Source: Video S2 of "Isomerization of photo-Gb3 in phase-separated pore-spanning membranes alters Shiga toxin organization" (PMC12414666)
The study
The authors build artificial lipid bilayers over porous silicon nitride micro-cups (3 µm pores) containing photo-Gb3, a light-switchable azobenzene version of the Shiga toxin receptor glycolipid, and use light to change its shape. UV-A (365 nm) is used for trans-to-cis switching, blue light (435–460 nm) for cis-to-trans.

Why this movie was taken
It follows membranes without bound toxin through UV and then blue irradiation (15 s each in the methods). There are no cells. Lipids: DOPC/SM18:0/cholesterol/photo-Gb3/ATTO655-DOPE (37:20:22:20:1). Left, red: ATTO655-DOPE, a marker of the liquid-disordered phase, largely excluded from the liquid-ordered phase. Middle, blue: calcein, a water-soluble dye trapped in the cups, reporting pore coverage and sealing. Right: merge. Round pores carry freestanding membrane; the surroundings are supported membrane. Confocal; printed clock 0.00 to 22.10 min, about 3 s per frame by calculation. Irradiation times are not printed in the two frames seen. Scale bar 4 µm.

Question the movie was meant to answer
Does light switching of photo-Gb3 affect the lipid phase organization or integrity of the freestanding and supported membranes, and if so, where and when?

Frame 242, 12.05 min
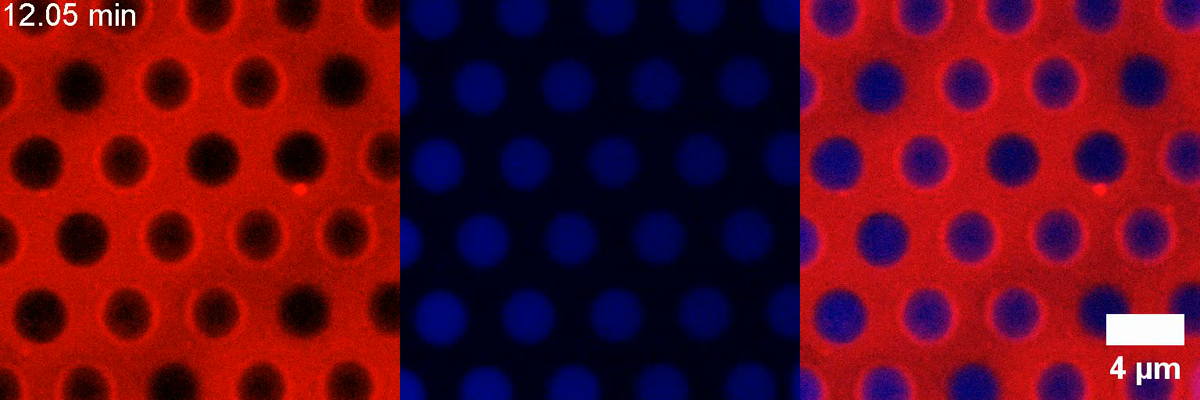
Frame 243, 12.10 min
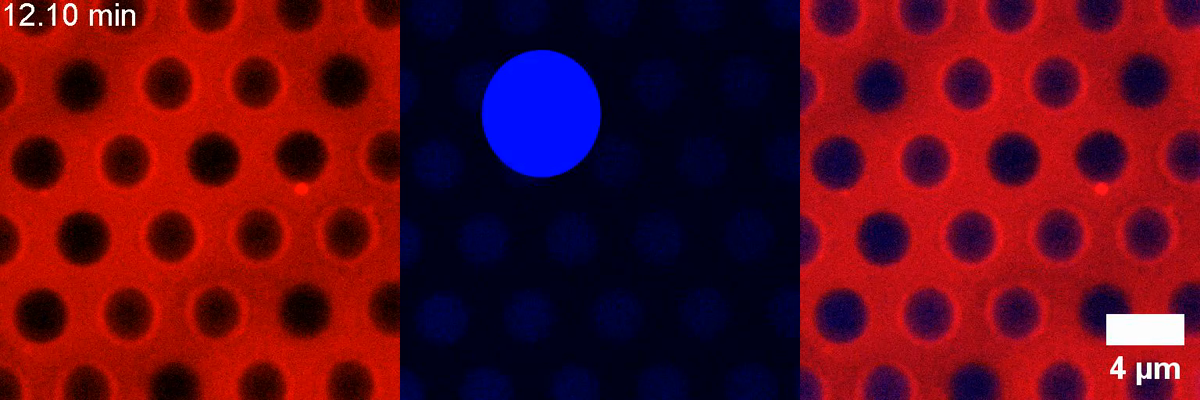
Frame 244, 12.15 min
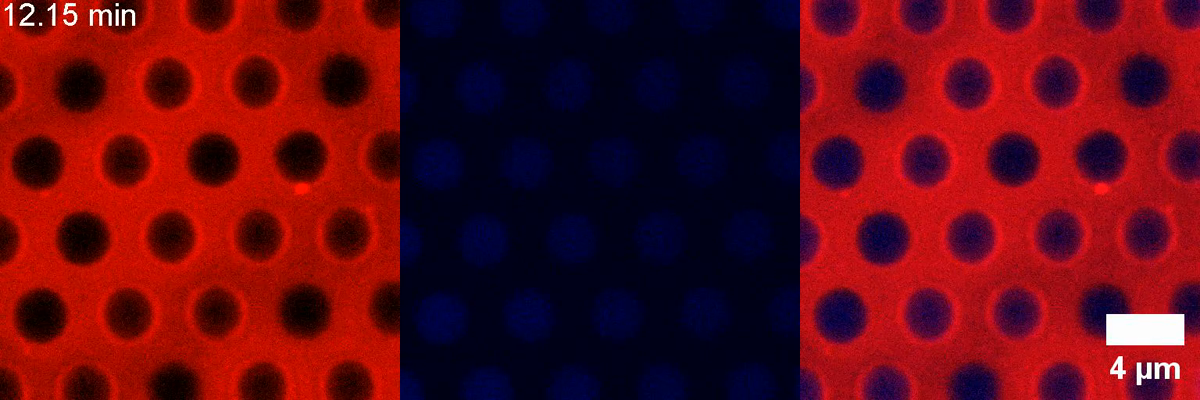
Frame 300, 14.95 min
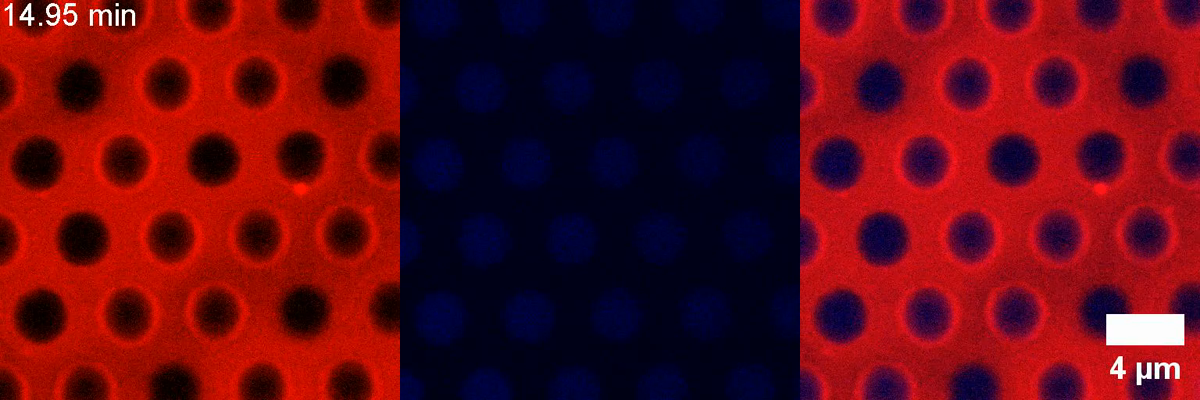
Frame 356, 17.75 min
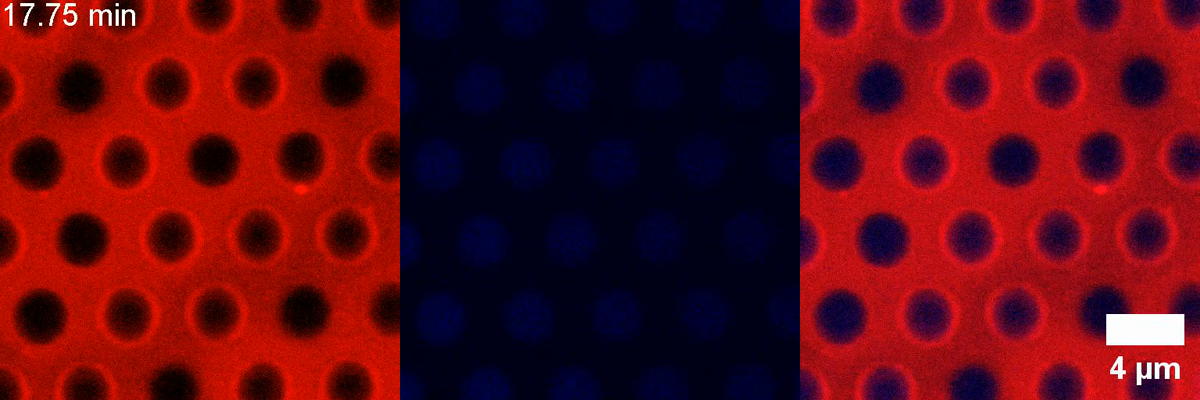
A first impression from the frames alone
One pore membrane switches class at the blue pulse and never returns. Seen: between 12.05 and 12.10 min this pore goes from strongly depleted to clearly brighter, first on the side facing the speck. It evens out in about 20 s, gains an edge ring and stays brighter to the end. This opposes the expected blue effect, since other pores lose Ld patches or stay dark. Established: membrane under tension can take up attached vesicles, and trans photolipid occupies less area than cis. Inference: blue light shrinks membrane area and raises tension, so the pore pulls in Ld lipid from the speck or rim, or its membrane height jumps. The two pore classes would then be two stable states of one membrane, with light able to trigger the jump. The speck also looks smaller late in the movie, as transfer would predict, but bleaching could do the same.

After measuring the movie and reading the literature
One sealed membrane brightens at the blue pulse
At the single blue flash, one of eight fully visible dark membrane patches took on extra fluid-phase dye from one edge and kept gaining it for ten minutes without leaking, but it ended only about halfway to the bright kind, and nothing measured here shows that the light-switchable lipid caused it.

What is missing comes first: this is one event in 1 of 8 fully visible dark pores, after one blue pulse, and it recurs in 0 of 2 testable movies. There is no z-stack, ordered-phase dye or repeat pulse, so its shape and cause are untested.

Freestanding membranes over pores look dark because the fluid-phase dye is excluded. Eight of 16 full pores are strongly dark; eight have a brighter, graded interior. The first reader saw one dark pore jump to the bright class at the blue pulse.

The jump is real. Between frames 242 and 243 the pore gains 0.065 of bilayer brightness, about seven times its noise, the largest one-frame step of any full pore. It had been dimming slowly and afterwards brightens steadily. Dye enters most on the side with a bright speck. Image shift, edge sharpness, bilayer brightness, calcein bleed-through and leakage do not explain it. The 15 s exposure probably lies within that frame interval (inference).

The description needs narrowing. The pore covers about a quarter of the gap to the bright class at once and half by the end. It stays lopsided. Its rim grows over minutes on part of the edge and had begun to rise slightly before the pulse. The speck does not empty, and a second dark pore with an edge speck fell instead. A pore cut by the right border does reach bright-class brightness, but gains about 70% of its change between pulses, with smaller steps at UV and blue. These results count against a two-state switch and against a simple role for the speck.

In the control without photo-Gb3, 0 of 15 dark pores step up at blue; in the toxin-bound sample, 0 of 16 pores do. With one event, these zeros cannot separate lipid switching from heat or photochemistry.

The preferred reading, inferred and only slightly favoured, is that the membrane's contact with the pore edge moved and a sloping fluid-phase collar crept inward. Bright rims at the pore edge fit this. The sudden part is mainly interior dye, however, so flat spreading of fluid phase remains a strong rival.

The source paper reports that blue light removed the remaining fluid patches and shows this field in Fig S3A without comment. Figs 3 and 4 do not show it. Its Fig S7 labels static 'bend' membranes. Light-driven area change in azobenzene vesicles is known. What is new is one time-resolved case, a modest caution against averaging pores.

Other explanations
1. Flat redistribution: Ld phase spreads from the support or an Ld lake sticks to the rim, without bending. For: the sudden part is interior dye, starting at one side. Against: lakes are lost at blue elsewhere, and the advance lasts 10 min with a growing partial rim. About 35%.
2. Lipid pulled from the speck by tension (first reader). For: starts on that side; speck centroid moves about 0.8 px toward the pore. Against: speck excess rises; the other speck-bearing dark pore fell; the detector lists no speck at the right-edge pore. About 10%.
3. As cause of the trigger, light damage or heat rather than photo-Gb3. For: one-way change; blue 150 versus UV 3 mW/cm2. Against: 0 of 15 dark control pores step up, but with 1 of 8 here that difference cannot separate the two (inference). About 45%, with 20% for coincidence.
4. Global focus or brightness shift. In the control, the bilayer jumps 14% and the four bright pores rise 0.01-0.02 at blue, and the right-edge pore here also rises. Against for pore 4: bilayer steady, no drift, other seven dark pores level or down. <5%.
5. Two stable states with a jump. Against: pore 4 stays intermediate and the right-edge pore moves gradually. About 5%.

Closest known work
Nearest opened: PMC12414666 (source). Same membranes and light; Ld lakes appear with UV and vanish with blue; static 'bend f-PSMs'. Left as new: one time-resolved case of a sealed pore gaining Ld dye at blue and continuing to gain it.
PMC10625111 (opened in part): azo-PC vesicles expand under UV and shrink equally under blue. A possible driver, but vesicles, no pore rim or phase boundary.
PMC3565373 (opened in part): theory of phase separation in pore-spanning versus supported segments; no light, no kinetics.
PMC8071798 (opened in part): pore-spanning membrane review; passages read concern vesicle docking at pore edges.
PMC9536078 and PMC6386522 (not opened): photolipid domain changes in vesicles and model bilayers.
Searches found no such event, but cover titles and abstracts of open papers only.

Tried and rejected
Rejected for pore 4: drift, loss of focus, bleed-through, bleaching, leakage, gamma. Speck emptying: not supported. Speck as sufficient cause: went against (1 of 2 speck-bearing full dark pores). Sudden rim formation: went against (rim rises mostly after the pulse). Strict two-state switch: went against. Strict blue dependence of class change: went against, since the right-edge pore made about 70% of its gain between pulses. Repeat in other movies: 0 of 2 testable. The step search is able to find real events: it finds UV-induced lakes in main and mmc4 and the pore-4 step. In mmc4 all 16 pores fell at its blue pulse, placed at frame 293 from the calcein drop.

